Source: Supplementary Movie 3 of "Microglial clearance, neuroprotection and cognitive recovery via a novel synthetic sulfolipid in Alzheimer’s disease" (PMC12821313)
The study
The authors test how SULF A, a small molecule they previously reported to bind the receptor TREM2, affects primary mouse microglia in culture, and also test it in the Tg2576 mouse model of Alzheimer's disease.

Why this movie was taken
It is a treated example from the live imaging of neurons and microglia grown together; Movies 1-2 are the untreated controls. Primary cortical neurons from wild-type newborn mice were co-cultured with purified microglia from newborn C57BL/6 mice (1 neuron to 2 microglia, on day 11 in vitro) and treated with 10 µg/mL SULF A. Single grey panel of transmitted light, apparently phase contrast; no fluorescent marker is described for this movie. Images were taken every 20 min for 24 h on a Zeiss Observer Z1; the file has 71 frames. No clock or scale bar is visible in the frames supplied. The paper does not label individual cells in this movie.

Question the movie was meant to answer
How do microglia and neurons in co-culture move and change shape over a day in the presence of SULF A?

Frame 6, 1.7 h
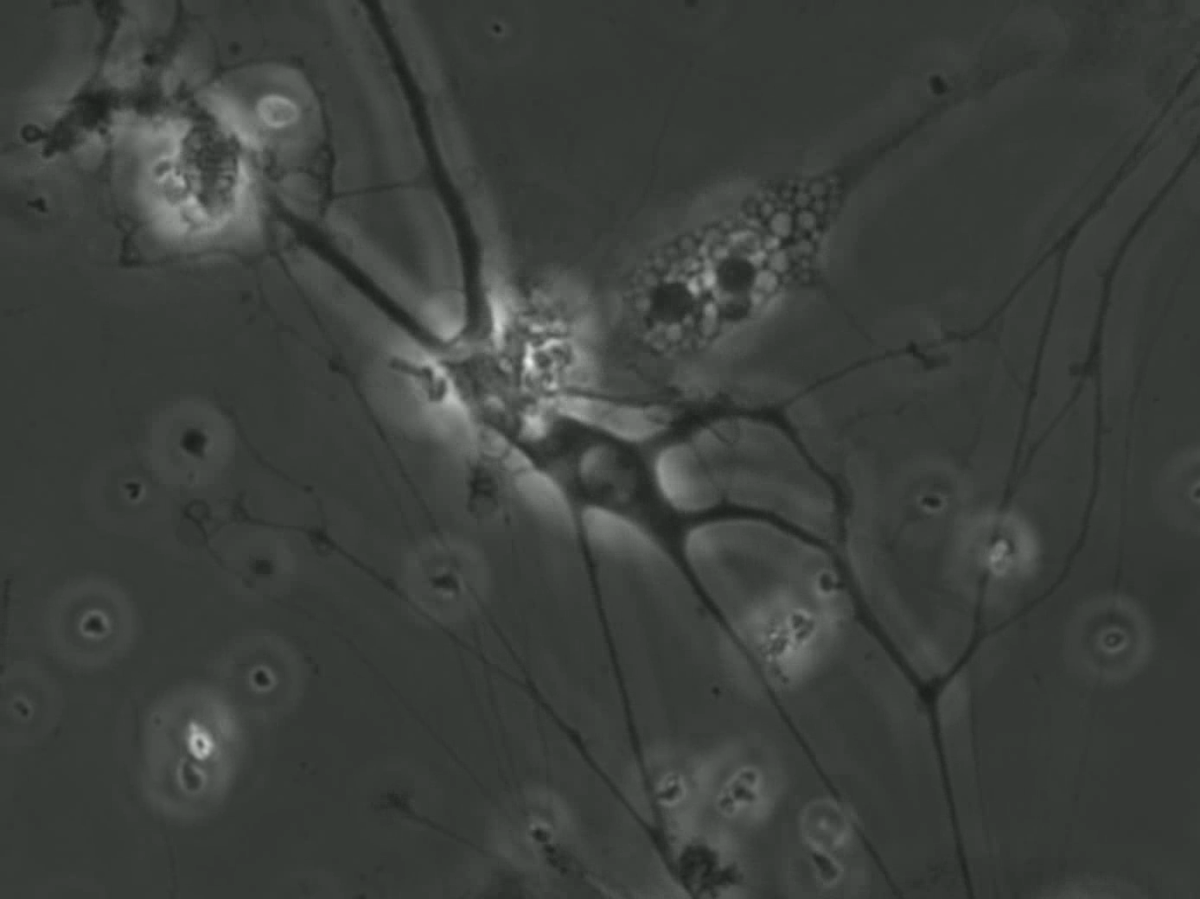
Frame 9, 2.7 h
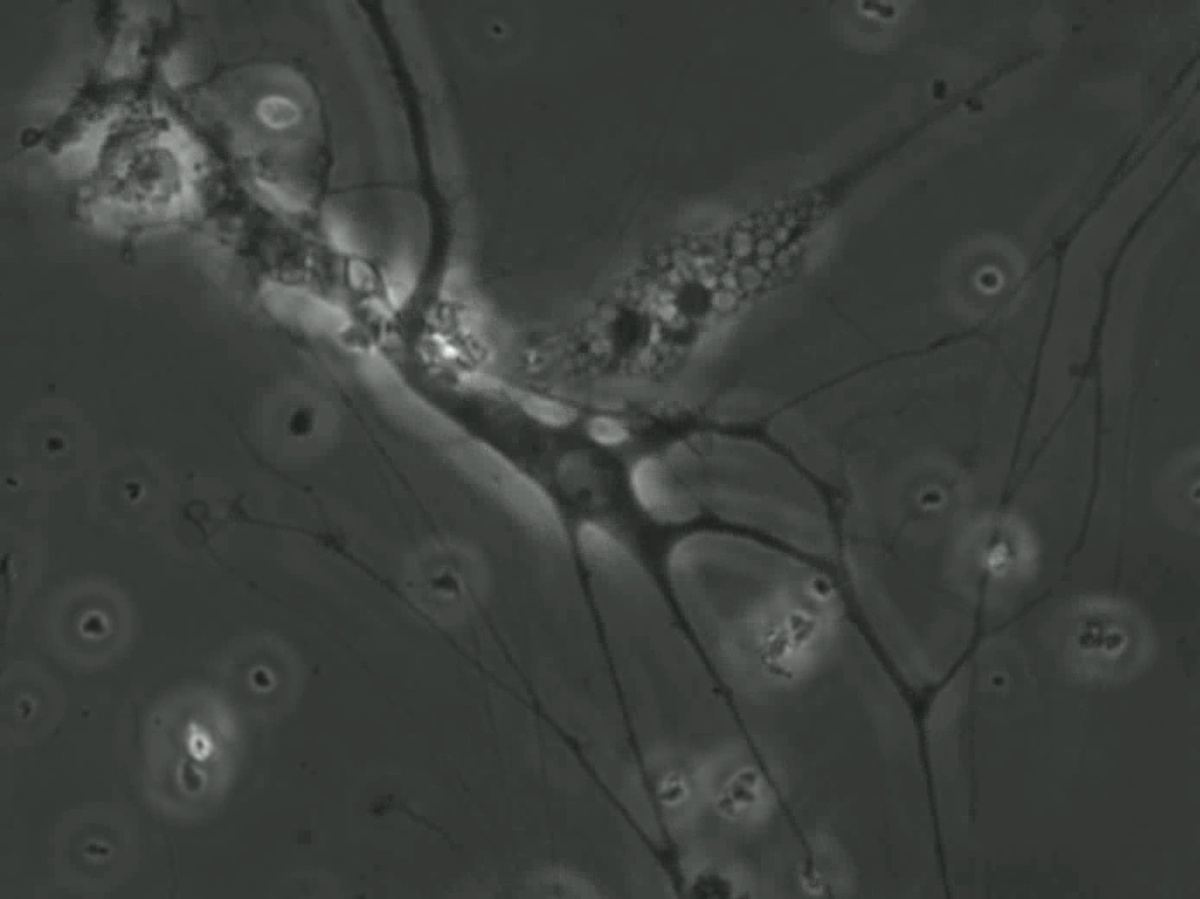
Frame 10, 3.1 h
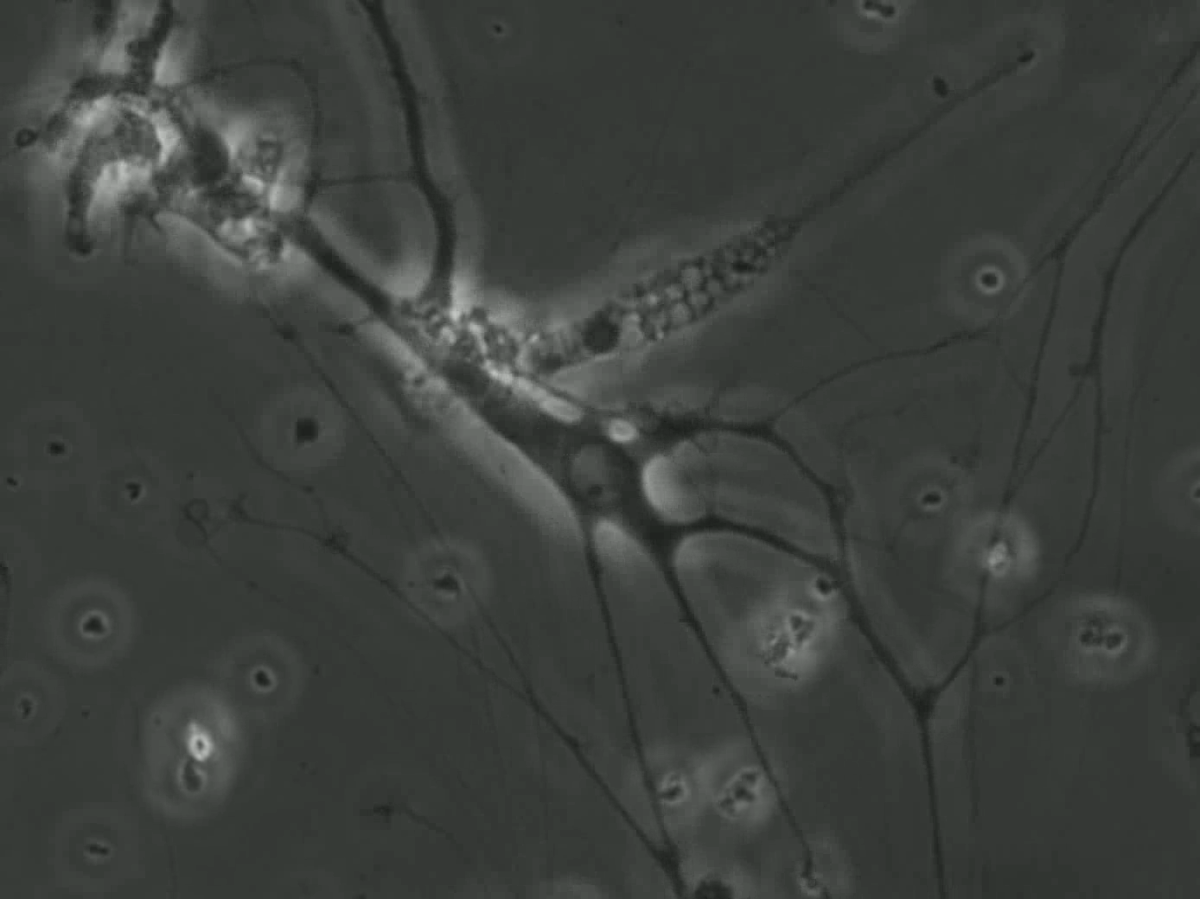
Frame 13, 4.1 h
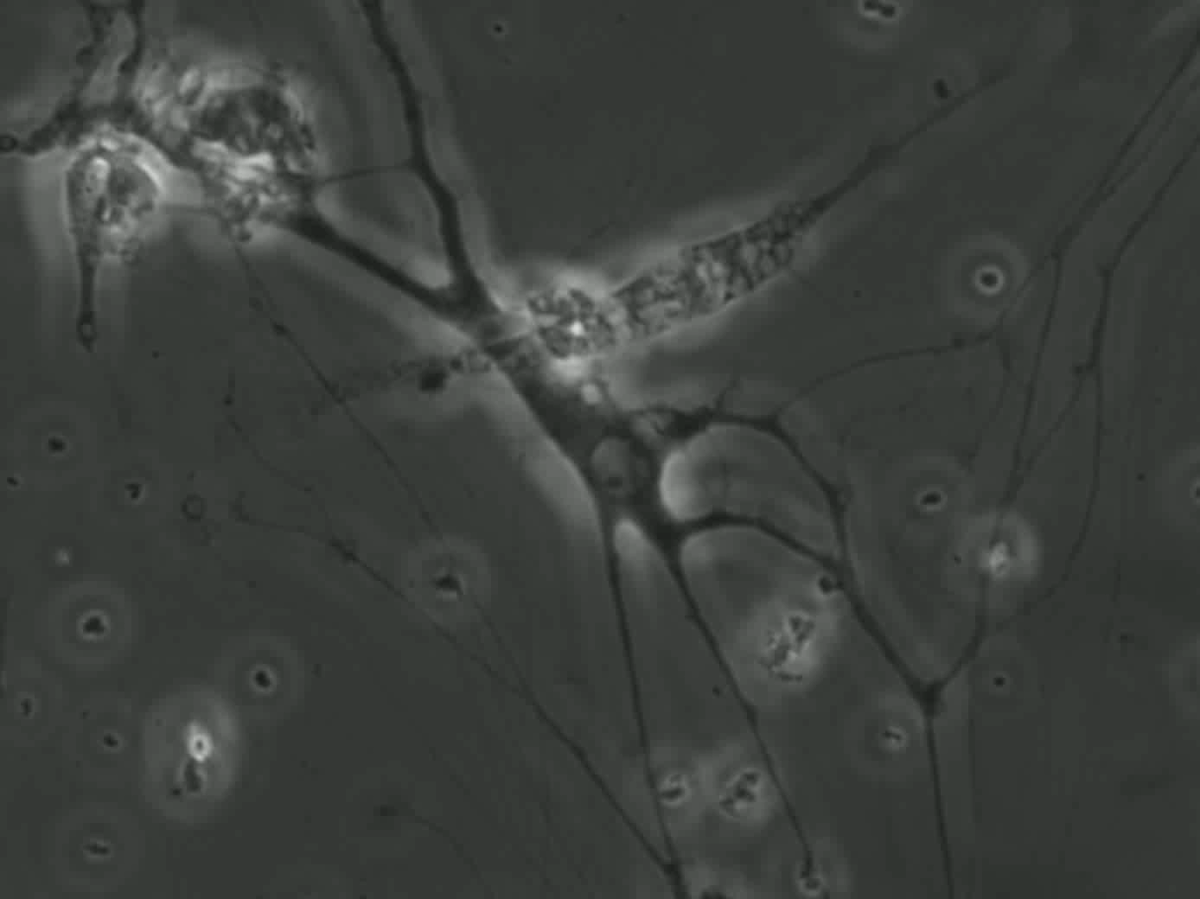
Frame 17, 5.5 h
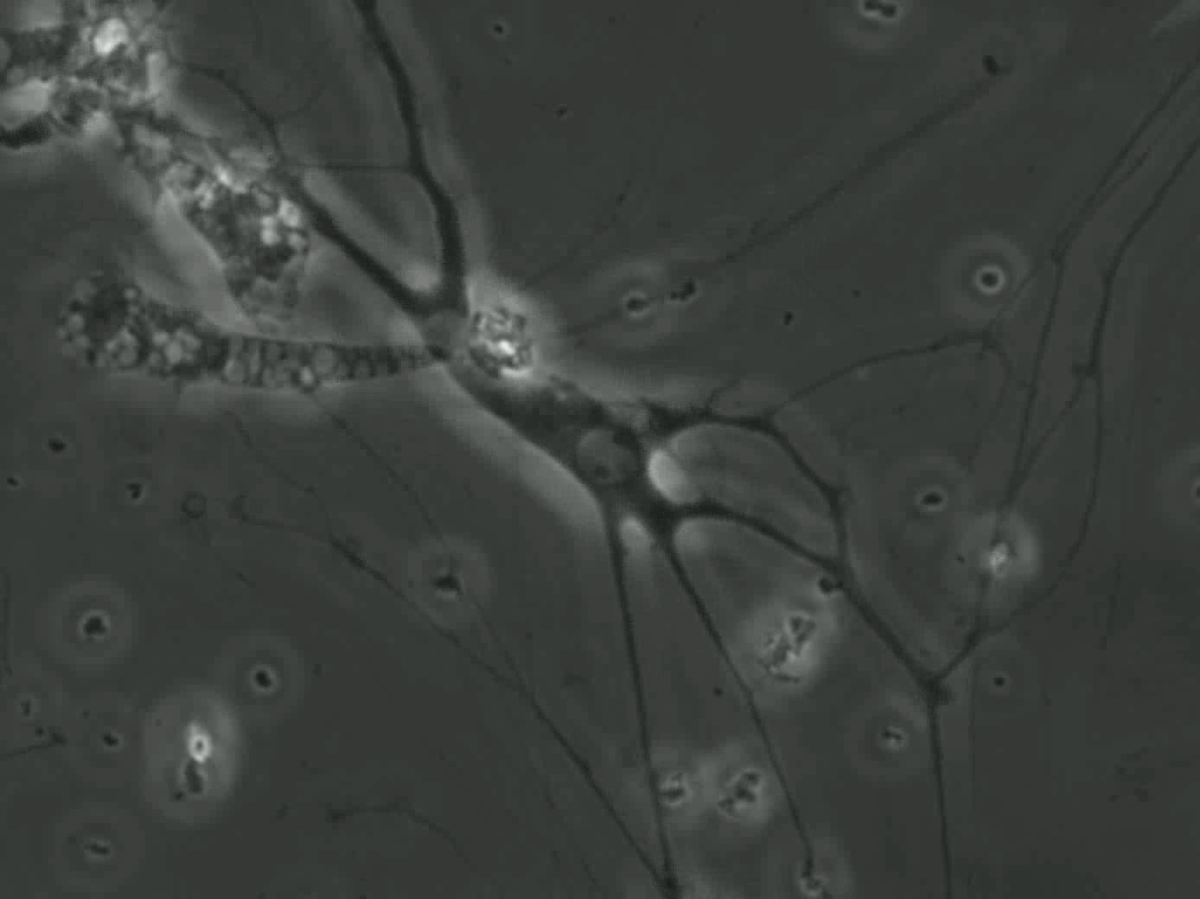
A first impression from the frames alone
A brief microglial pull may turn two separate neuronal processes into one lasting shaft. Seen: at 0.0-0.7 h the two thick processes run side by side with clear gaps between them. The ruffled microglia reaches and straddles them at about 1.0-1.7 h, and the gaps close. After the cells let go (3.1 h, 4.1 h, 13.0 h, 21.9 h) the part near the body stays a single smooth shaft to 24.0 h, although bends and body position partly spring back. So the deformation has an elastic part and a lasting part. Established: neurites can zip together when shaft adhesion outweighs tension. Inference: microglial traction may bring shafts into contact so that their own adhesion locks them, letting a patrolling cell remodel neuronal architecture without engulfing anything. This differs from the lower processes, which join with no visible microglia at their junction.

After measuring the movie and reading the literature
Neurites merge with and without microglial contact
Two thick branches of a cultured neuron became one lasting shaft around the time a microglial cell climbed over them, but the gap was already narrowing before contact and two other pairs of branches merged with no cell sitting at the fork, so a microglial cause is not shown.

The test that matters most came out against the causal idea. If a microglial pull closed the gap, the gap should be stable until the cell arrives. It is not. Median separation of the two upper processes is 77, 77, 68, 58.5 and 57 px in frames 1-5, measured at up to 13 stations moved with the nucleus. The cell's protrusion enters the gap at frame 4, one frame after narrowing starts, and the loss is then no faster. A few single stations looked abrupt, but the protrusion itself crosses there, and frame 5 has few usable stations.

The visible outcome is real. In this one neuron, two thick processes are separate at first and one shaft from about frame 9 to the end, with the fork moved from about 55 to more than 200 px from the nucleus. The cell body shifts about 50 px and partly returns. Drift is too small to explain this. But the microglia does not let go at 3-4 h: a rounded cell or remnant stays until about frames 43-45, so the shaft is seen uncovered only at about frames 46-47 and 66-71. The joining itself is hidden.

Across four movies I found three clear merging forks, in two movies. A microglia straddled one of the three. The lower fork of the same neuron closes from 125 px to nothing at one row over frames 1-23 and travels on for hours. An untreated neuron in MOESM3 closes a fork in the same way, the crotch moving from about 50 to 166 px from the nucleus over frames 41-61. Neither is a clean microglia-free control: a protrusion touches the cell-body flank near the lower fork in frame 8, and in MOESM3 a cell presses on one limb far from the crotch. Conversely, in MOESM6 a cell crosses a process beside a fork without lasting merging.

The best account is ordinary zippering or advance of the fork, possibly helped by the microglia here. Nearest known work is PMC5478281, where axon shafts zip through adhesion against tension, including after micropipette manipulation. Microglial traction strong enough to help is plausible from gel measurements (PMC4585148). Adhesion, tension and microglial force are all untested in this film, and phase contrast cannot separate adhesion from cytoplasm spreading into the fork. The source paper does not describe the event in the passages read; Fig. 2C shows only the end state.

What is left as new is small: one film of a microglia on a merging fork, with cause unproven.

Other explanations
1. Neuron-wide loss of tension or cell-body movement already closing both forks. For: upper gap falls 77 to 68 px and lower 125 to 113 px before contact. Against: the large cell-body displacement and completed closure come with the cell on top. About 45%.
2. Microglial tug starts closure directly. For: displacement and partial recoil at frames 4-13. Against: pre-contact narrowing, no acceleration at frame 4 in the many-station measurement. About 20%; as a helper, 40%.
3. Indirect effect of the tug on the lower fork by changing its angle. For: lower separation falls from 101 to 70 px at frames 5-10. Against: it continues for hours after recoil. Possible contributor, 40%.
4. Cytoplasm of the cell body advancing into the fork rather than shafts adhering. For: broad granular base in frames 17-25; cell-body-like joined segment in MOESM3. Against: narrow dark shaft later (dark run mostly 11-23 px). About 25%, not separable.
5. Held shut by attached cell or debris: about 15%.
6. Halo or overlying cell hiding a gap: under 10% at frames 46-47 and 66-71.
7. SULF A effect: no support; the untreated neuron merges too.
Rivals overlap, so they do not sum to 100.

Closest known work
PMC5478281 (opened), nearest: axon shafts zip and unzip spontaneously, under drugs and under micropipette manipulation, as adhesion competes with tension. Same: moving fork, lasting bundling. Differs: thin olfactory axons, no microglia, induced transients of minutes. Left as new: only a film of a microglia on a merging fork of thick processes near a cortical cell body, without proof of cause.
PMC4585148 (opened): microglial traction on gels, about ten times hippocampal neuron traction stress; makes pulling plausible.
PMC12696177 (review, opened): loss of microglia or DAP12 defasciculates callosal axons in vivo; same theme, described mainly as signalling and trophic support.
PMC4699001 and PMC4109015 (not opened; search openings only): zippering model; microglial displacement of synapses.

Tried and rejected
Tests the causal claim needs: gap stable until contact (run; came out against); no merging without a microglia at the fork (run; came out against); merged state persisting uncovered (only short windows); every fork contact merges (1 straddled fork merged, 1 contact beside a fork in MOESM6 did not; no rate can be claimed). Cannot be run here: neuron-only cultures, membrane label, adhesion block, faster imaging.
Methods that failed: ring profiles picked up other processes in MOESM3 and at outer radii; row profiles there were too cluttered; a texture index for microglia failed its positive control (visible cell 2.0-2.8, fork 2.7-3.8), so absence of cells at forks rests on viewing. Lower-fork row profiles with looser settings were contaminated. Apex values at the low threshold for frames 30-34 differ (560, 575) from the higher threshold (588, 604), which matches the grid view. Nuclei are hand-marked. My first reading, that separation fell fastest on contact, was not upheld by the many-station measurement.

